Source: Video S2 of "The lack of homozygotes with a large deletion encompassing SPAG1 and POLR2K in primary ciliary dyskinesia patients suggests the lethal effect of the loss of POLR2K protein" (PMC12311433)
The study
SPAG1 is needed to assemble dynein arms of motile cilia, and its variants underlie primary ciliary dyskinesia. A large deletion found in patients removes parts of both SPAG1 and its neighbour POLR2K, an RNA polymerase subunit gene. The authors silence each gene separately by dsRNA feeding in the flatworm Schmidtea mediterranea, and POLR2K also in human cells.

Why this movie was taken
Planarians move using motile cilia on their ventral side, so their locomotion is used to test cilia function. One whole, unlabelled worm is filmed in a single panel, as a dark body on a bright field; no fluorescent marker is used. The movie is most likely of a worm given Smed-spag1 dsRNA, but the caption does not say; it could be the control given eGFP dsRNA. Locomotion speed in the paper was measured on day 2 after the last dsRNA dose. Frame interval and scale are not given.

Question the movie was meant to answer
How does the worm move across the field, at what pace, and what does its body shape do meanwhile?

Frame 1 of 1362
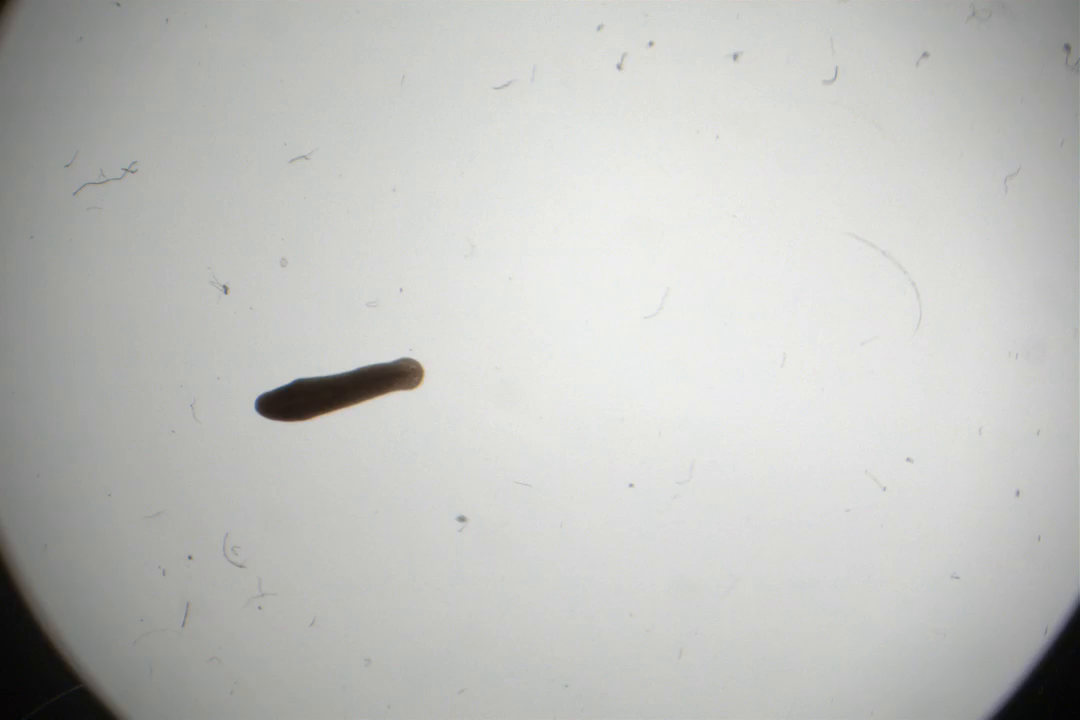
A planarian normally glides because multiciliated cells of its ventral epidermis beat thousands of motile cilia against a layer of secreted mucus, while the body-wall muscle mostly steers and holds the body flat and extended. Each ciliary stroke is powered by dynein arms, which are pre-assembled in the cytoplasm with the help of factors such as SPAG1 before being docked on the axoneme. If SPAG1 is lost, cilia may still form but beat weakly or not at all. In other planarian studies, worms with failing cilia fall back on their muscles and inch along by slow waves of contraction and extension. The experiment therefore reads molecular motor assembly through whole-animal behaviour: smooth, steady travel with a constant outline would point to working cilia, whereas slow progress with rhythmic changes in length and width would point to muscle taking over.

Here the worm is intact and moderately extended, its dense tissue blocking the transmitted light. One end is narrower, with a paler, rounded tip that is probably the head, and the opposite half is thicker. The sides are slightly uneven, with a shoulder where the body widens, which could be local muscle contraction or just a passing posture. One frame cannot show speed, direction or ciliary beating, nor reveal which dsRNA the worm received.

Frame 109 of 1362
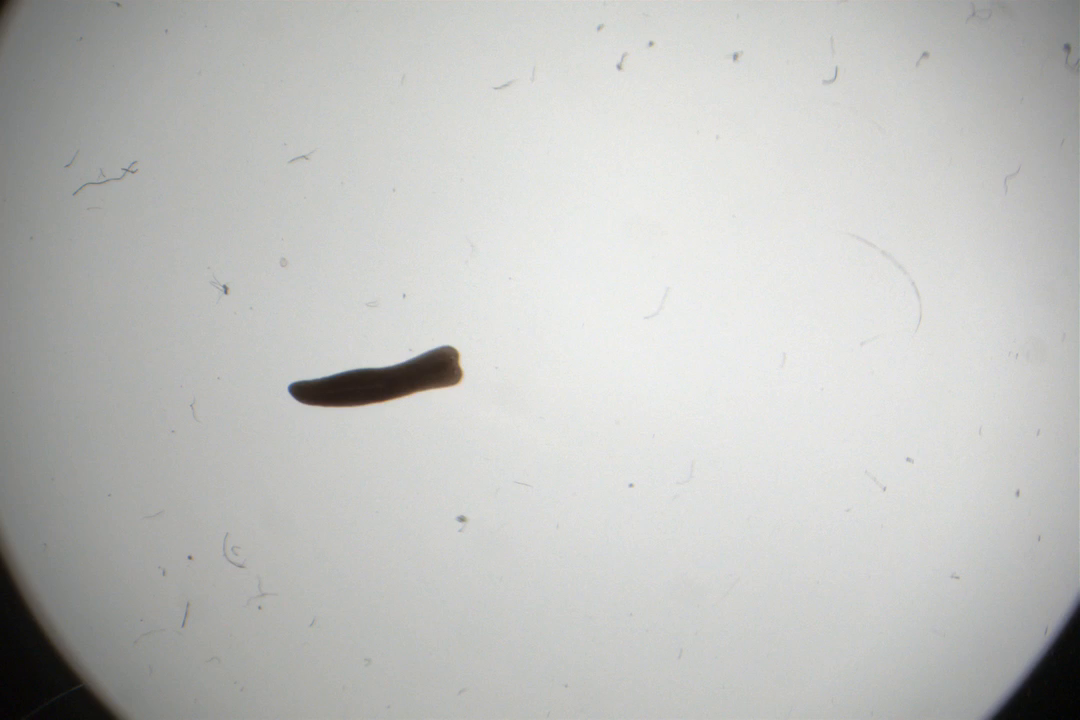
The worm makes one inching cycle, so body-wall muscle is driving much of this movement. It first shortens by about 13%, drawing its thick rear forward while the head broadens, notches and barely advances. The head then narrows to a pale, rounded tip and reaches ahead, stretching the worm about 5% beyond its starting length. During this reach the rear does not simply hold: it slips back by about 3% of a body length, probably pushed by the stretch. The head has now flared again into a blunt, notched end and the rear has started forward, so the next pull is under way. Longitudinal muscle presumably shortens the body, and circular muscle squeezes it thin and long, with alternate ends anchored by mucus and adhesive secretions.

The net gain is only about a fifth of a body length over 108 frames, in the direction of the narrow end, which supports calling it the head. Steady ciliary gliding would move both ends together, and a rear sliding backward argues against strong forward thrust there, so this pattern fits weak ciliary thrust, as expected after SPAG1 loss. Irritated planarians with working cilia can also switch to a muscular gait, scrunching. But the stretch here is about 17% of the longest length, against roughly 44% for scrunching in this species (PMC6894859). One cycle does not establish a rhythm.

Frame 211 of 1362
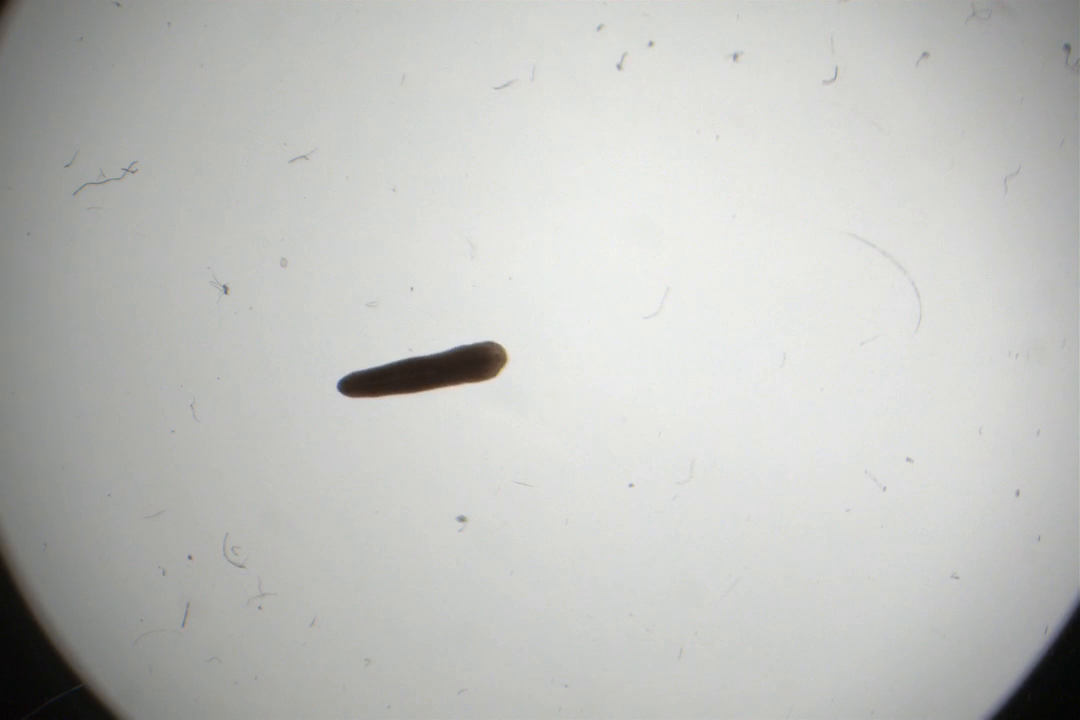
The worm repeats the inching cycle, so the muscular gait is now rhythmic rather than a one-off response. First the rear moves up behind a stalled, blunt head, shortening the body. The head then narrows to a pale tip and reaches forward while the rear slows and stops, making the worm about 13% longer than at its shortest. The head flares and notches again about 80 frames after the last flare, and stays fixed to within about 1% of a body length while the rear is pulled up by nearly a tenth. It advances again only as it rounds off for the next reach, so the front hold looks firm during the pull.

The thick part of the body moves as well. It leaves the flared head, sits behind the narrowing tip, and reaches the rear third at full stretch. This is a head-to-tail wave, as in planarian peristalsis, the muscular gait seen when ciliary beating is disrupted (PMC9362985). Circular muscle probably squeezes the head thin while longitudinal muscle shortens and thickens the region behind it.

Net travel is just over a quarter of a body length in 102 frames, close to the earlier pace. The repetition strengthens the case for weak ciliary thrust, as expected with SPAG1 loss, but beating is not resolved and residual ciliary propulsion could still contribute.

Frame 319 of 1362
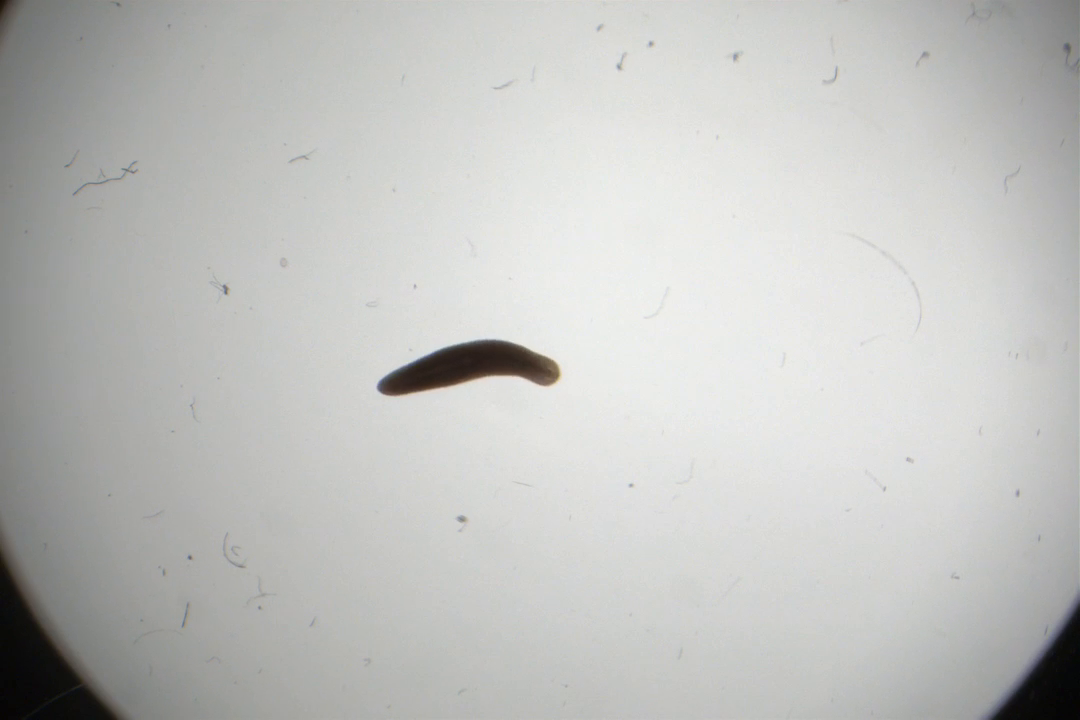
The worm adds a turn to its third inching cycle, so its muscles are now steering as well as contributing to propulsion. The head first narrows and reaches forward while the rear lags. It then flares to a squared-off end and stalls while the rear draws up and the body shortens. This flare comes roughly 70–90 frames after the last, matching the earlier rhythm.

The head next swings toward one flank and narrows again, reaching out along the new heading while the rear holds still. The body becomes about 15% longer along its curve than at its shortest. Longitudinal muscle on the concave side is probably contracting more than on the other, under control of the brain and ventral nerve cords. Worms with normal cilia also turn this way, so the bend says little about SPAG1.

Net advance is again about a quarter of a body length in 108 frames. This steady, slow pace remains consistent with weak ciliary thrust, but the worm's dsRNA treatment is still unknown.

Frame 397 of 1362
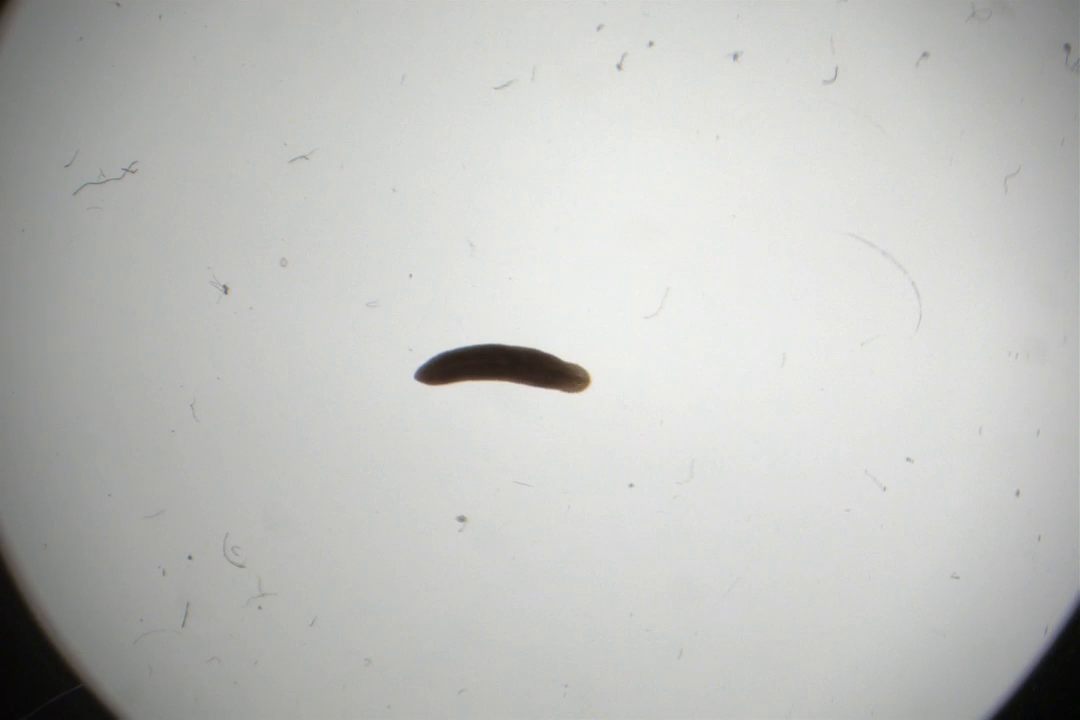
The worm completes a fourth inching cycle and starts another reach, so muscle-driven stepping continues through the turn. The head first extends along the new heading while the rear stays planted and slips back by about 2% of a body length. This is the longest stretch so far, about a quarter longer than the worm's shortest length just before it. The head then flares into a blunt, notched end and stalls as the rear draws up, shortening the body by about 18%. By the current frame the head has narrowed again and is reaching out while the rear nearly stops. Each flare still coincides with the rear's pull, which supports the head acting as the front anchor, although the adhesion itself cannot be seen.

The bend passes from behind the head to mid-body as the worm advances and flattens out. The trunk is probably following the head's path as the muscle asymmetry relaxes.

Net advance is nearly a fifth of a body length in 78 frames, much the same pace as before. Turning has therefore not disrupted the rhythm, which still fits weak ciliary thrust without identifying the dsRNA.

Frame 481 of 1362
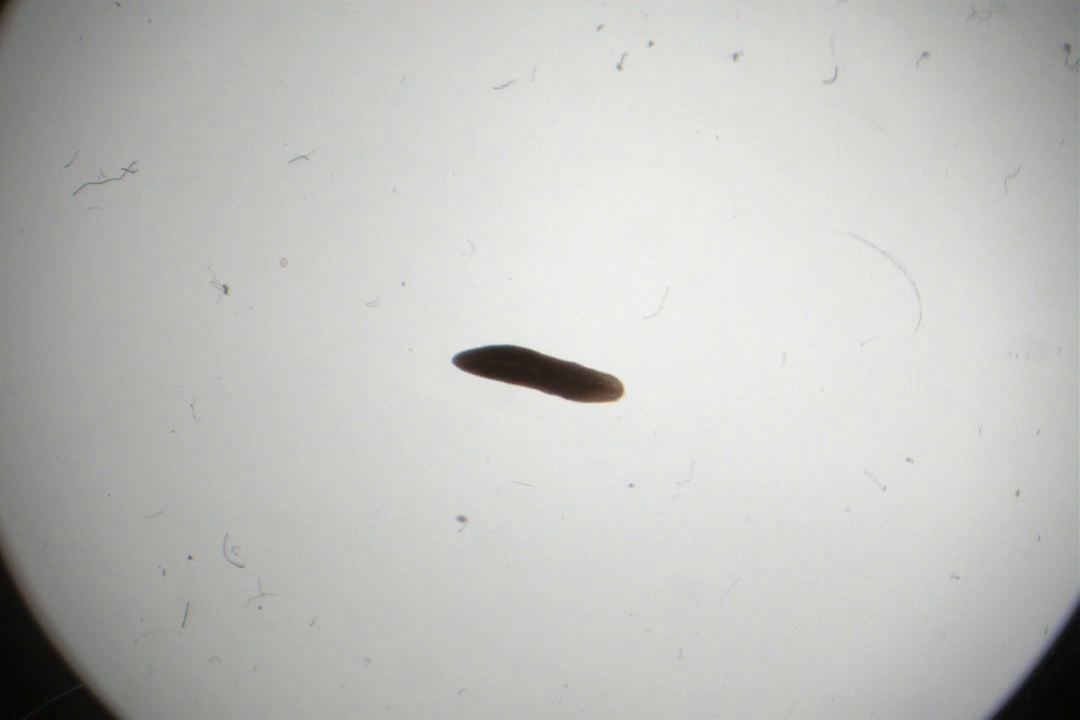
The worm completes a fifth inching cycle, and its two ends again take turns moving, as expected if body-wall muscle does most of the work. For the first half of the interval the rear stays planted, slipping back about 1% of a body length, while the narrow head reaches ahead and makes the body about 13% longer than at the start. The head then flares into a blunt end and stops dead while the rear is hauled up, shortening the worm by about 14%. Both anchors hold well here. Yet as the next reach begins, the head advances while the rear is still closing in, so the phases overlap slightly.

As the rear is drawn forward it follows the arch of the body, and the worm ends nearly straight, having turned its axis by about 10°. This supports the trunk tracking the head's path, with the left-right difference in longitudinal muscle tension probably fading.

Net advance is about a fifth of a body length in 84 frames, so the slow pace persists. A rear that stands still or slips back while the head moves suggests little net ciliary thrust there, but firm adhesion could also hold it.

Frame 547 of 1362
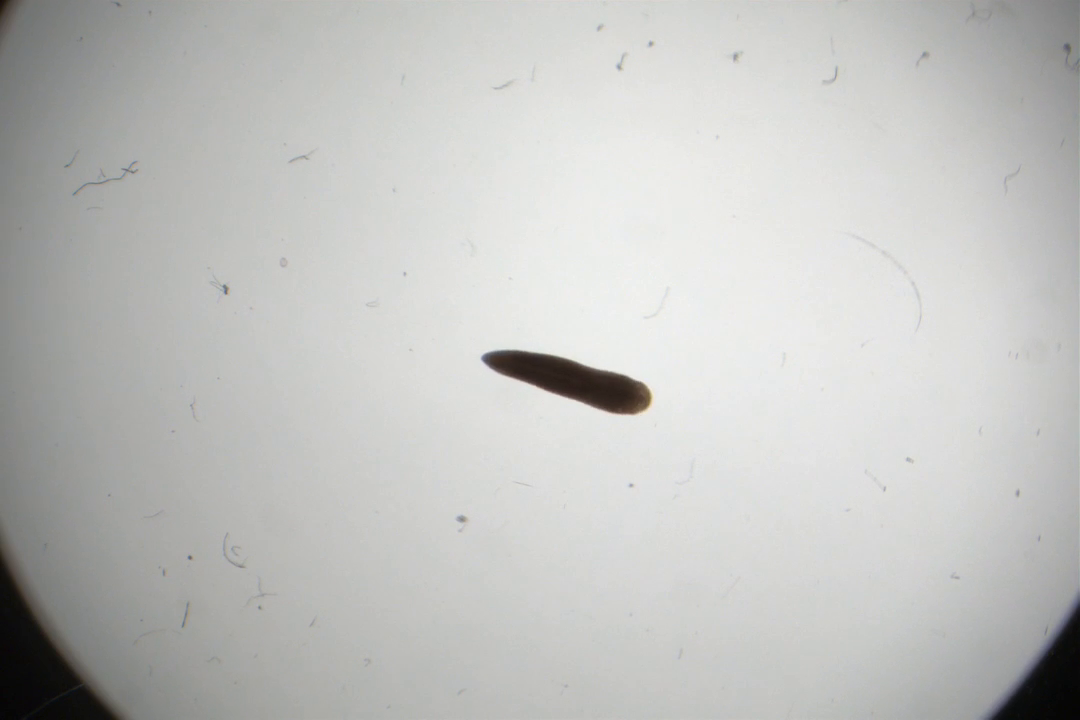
The worm completes a sixth inching cycle, now almost straight, and the rear's changing shape hints at how its grip is handed over. While the head narrows and reaches, making the body about 13% longer, the rear stays planted and its tip becomes blunter. The head then spreads into a squared end and stalls. As it spreads the rear begins to slide forward, and moves fastest once the head is fully flared and notched, tapering to a point as the body returns to its starting length. The blunt rear is probably pressed or glued to the substrate, and the pointed rear released and dragged.

The head is pale and thin while reaching, still pale when it first spreads, and dense once fully flared. This suggests that muscle redistributes nearly incompressible tissue, as in a hydrostatic skeleton. By the end it has rounded again for the next reach.

One cycle now takes about 70–75 frames, slightly quicker than the earlier ones, and the interval gains just under a fifth of a body length. The pace is therefore about the same or slightly faster. Inching persists without turning, which still fits weak ciliary thrust, though the dsRNA remains unknown.

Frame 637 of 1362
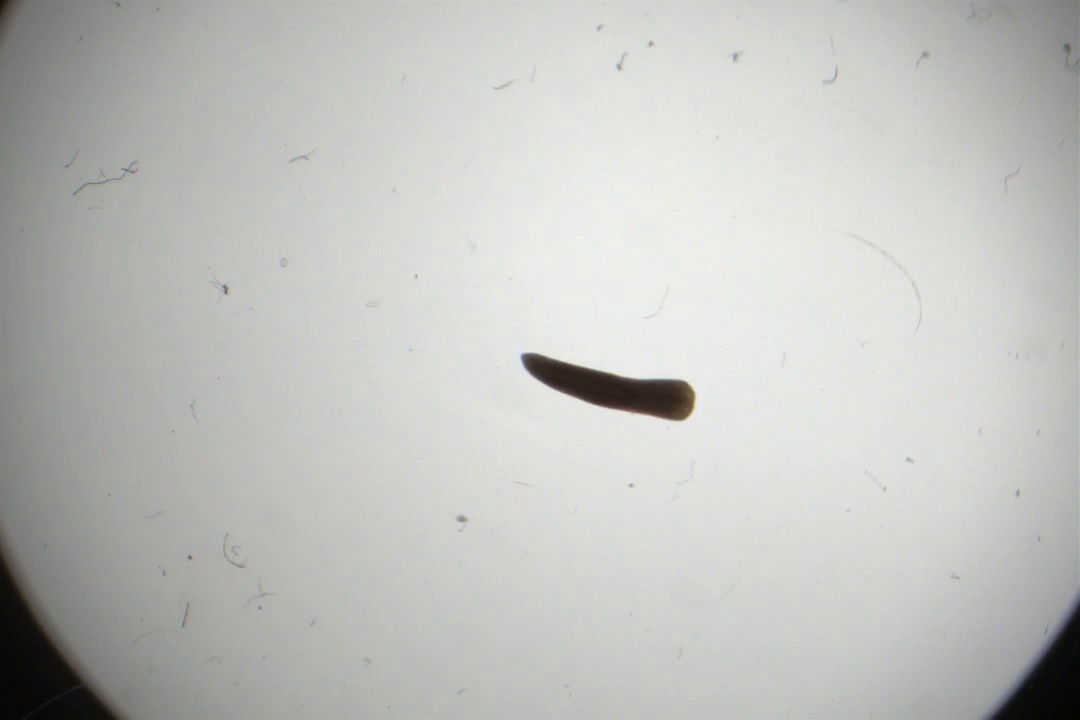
The worm completes a seventh inching cycle, but this time its rear is never fully planted, so its hold is weaker than in the three reaches just before. While the head thins and reaches, making the body about 14% longer, the rear creeps forward at about half the head's speed. The head then flares, notches and almost stops, and the rear roughly doubles its pace as the body shortens. The creep could be slipping adhesion, early longitudinal contraction, or residual ciliary thrust, which these frames cannot separate.

The bulk of the body shifts too: the thick region starts at the rounded head, passes to the rear half while the head is thin, and fades there as the head widens again. This supports the hydrostatic-skeleton reading, with circular muscle probably squeezing one region as another relaxes. A mild bend behind the head adjusts the heading, turning slightly back toward the opposite flank from the main turn.

Net advance is nearly a quarter of a body length in 90 frames, within the earlier range. The gait still fits weak ciliary thrust, though the treatment remains unknown.

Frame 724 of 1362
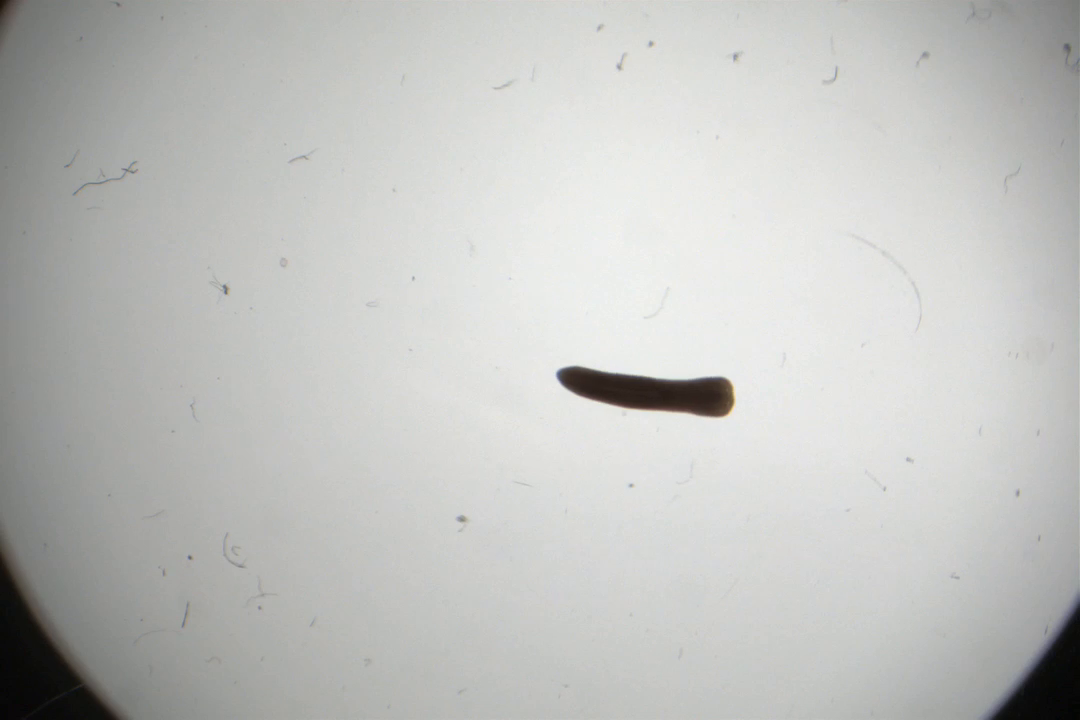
The worm completes an eighth inching cycle, and a near-pause at full stretch suggests that little ciliary thrust carries it between muscular strokes. Both ends first creep forward together at nearly constant length, either because the last pull overlaps the next reach or because residual cilia contribute. The head then thins to a pale tip and surges ahead, leaving the body about 9% longer. Next, the rear slows to about a quarter of its later speed and the head stops as its pale tip begins to spread. The head then flares, squares off and notches, and the rear slides up, accelerating as the body shortens by about 8%.

The thick region again runs from the flared head to the rear third, reached at full stretch with a slightly uneven flank, and it slims as the head widens. Longitudinal contraction is probably taking over from circular squeezing. The mild bend behind the head also relaxes.

Net advance is about a fifth of a body length in 87 frames, so the pace is unchanged. Firm grip could also hold back working cilia during the pause, so the dsRNA remains unknown.

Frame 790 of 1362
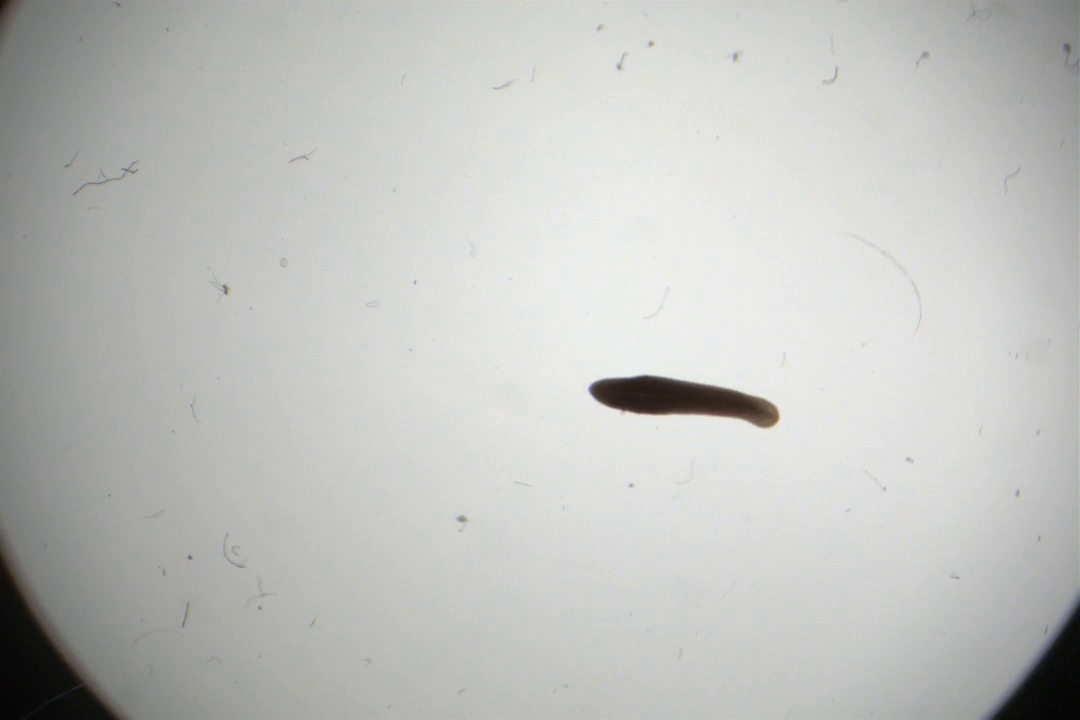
The worm begins its ninth inching cycle but has not yet flared again, and the head-to-tail wave is especially clear. A thick region starts at the flared head, then sits behind it as the head narrows, and reaches the rear third as the whole front half becomes slim and pale. This suggests that circular squeezing follows the bulge backward along the body, displacing tissue as the head reaches ahead. Thick regions could help grip the substrate, as in earthworms, which use similar backward-travelling waves. Grip is imperfect or keeps passing to new tissue, because the bulge also moves back by about 0.3 body lengths relative to the substrate.

The rear never stays planted: both ends move at first with little change in length, and the head then gains the lead, leaving the worm about 7% longer. That weakens the case made from the last pause, since residual ciliary thrust or a slipping grip could carry the rear here. The head also bends slightly to one flank, probably correcting course.

Net advance is about a fifth of a body length in 66 frames, close to or slightly above the earlier pace, but this is only part of a cycle and does not reveal the dsRNA.

